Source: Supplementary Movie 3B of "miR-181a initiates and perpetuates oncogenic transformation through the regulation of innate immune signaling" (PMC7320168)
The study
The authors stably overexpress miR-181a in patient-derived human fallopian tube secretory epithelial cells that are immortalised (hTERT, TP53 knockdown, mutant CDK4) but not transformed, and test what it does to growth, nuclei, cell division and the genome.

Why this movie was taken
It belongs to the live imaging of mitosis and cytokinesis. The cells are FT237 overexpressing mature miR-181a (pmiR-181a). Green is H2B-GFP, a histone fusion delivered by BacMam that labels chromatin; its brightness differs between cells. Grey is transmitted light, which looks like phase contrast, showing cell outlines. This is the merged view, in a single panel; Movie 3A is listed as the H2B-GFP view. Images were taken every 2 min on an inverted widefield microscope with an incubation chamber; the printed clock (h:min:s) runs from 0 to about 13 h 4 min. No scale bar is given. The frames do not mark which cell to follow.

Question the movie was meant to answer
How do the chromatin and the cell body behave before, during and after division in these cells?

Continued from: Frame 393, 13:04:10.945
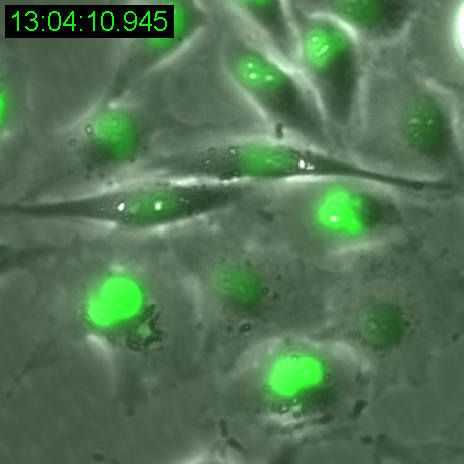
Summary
These FT237 cells divide by condensing chromatin, rounding and cleaving, then re-spread, but some sisters stay tied by chromatin. CDK4 mutation and TP53 knockdown favour continued cycling. The H2B-only view of the same field (Movie 3A) shows chromatin that the phase halo hides here. Two bright cells begin the movie linked by a thin H2B bridge that parts at about 0:20-0:26. Three cells then divide. The brightest rounds by 0:14, separates its chromatin at 1:20-1:24 and gives daughters with extra chromatin bodies, joined by a bridge resolved from about 2:18. As they migrate apart the bridge stretches from less than half a nuclear diameter to about two, draws the lower nucleus to a point, and parts between about 8:30 and 8:56. An upper cell condenses from 1:34, separates its chromatin at 2:12-2:14 and re-spreads by 2:42. A third draws a nuclear side body into its condensing chromatin and furrows by 3:10; its daughters overlap from about 3:56 to 4:30, then part. Neither of these pairs shows a bridge. After 3:10 no tracked cell divides; cells migrate, contract and align.

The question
Before division, spread cells round up as chromatin condenses (0:00-0:40, 1:34-1:50, 2:34-2:50). Cleavage follows at 1:20-1:24, 2:12-2:18 and 3:06-3:10. Afterwards daughters flatten, and no cytokinesis failure is confirmed. The first division nevertheless leaves a chromatin bridge lasting at least six hours and persistent extra bodies in both daughters, so completed cleavage did not mean complete separation. Saturation hides the bridge's origin in anaphase, and abscission was never resolved. A scrambled-miR cell in Movie 1A, with a different reporter, took about 35 min from marked rounding to furrow, within the range here. No matched H2B control was available, so nothing here can be assigned to miR-181a.

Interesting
First, the bridge parted as one sister began directed spreading while another cell wedged between them. Traction probably broke it; in other human cells breakage requires actomyosin force [PMC7347108] and correlates with bridge elongation [PMC8699595]. The timing is clear, the cause is not. Myosin inhibition, membrane and lamin markers, and TREX1 loss would test it.

Second, the division taking roughly an hour produced the bridge and extra bodies, while another taking about 25 min did not. Its mother's nucleus was already lobed, so earlier damage could cause both delay and missegregation. With one cell each, this is speculative; many H2B-tracked divisions with controls would test it.

Third, the side body on the third cell's nucleus condensed in step with it, joined the main mass and was absent from the daughters. Mitosis may therefore reabsorb some nuclear buds or micronuclei. The sequence is fairly clear, but whether an envelope separated the body is unknown; lamin imaging through mitosis would tell.

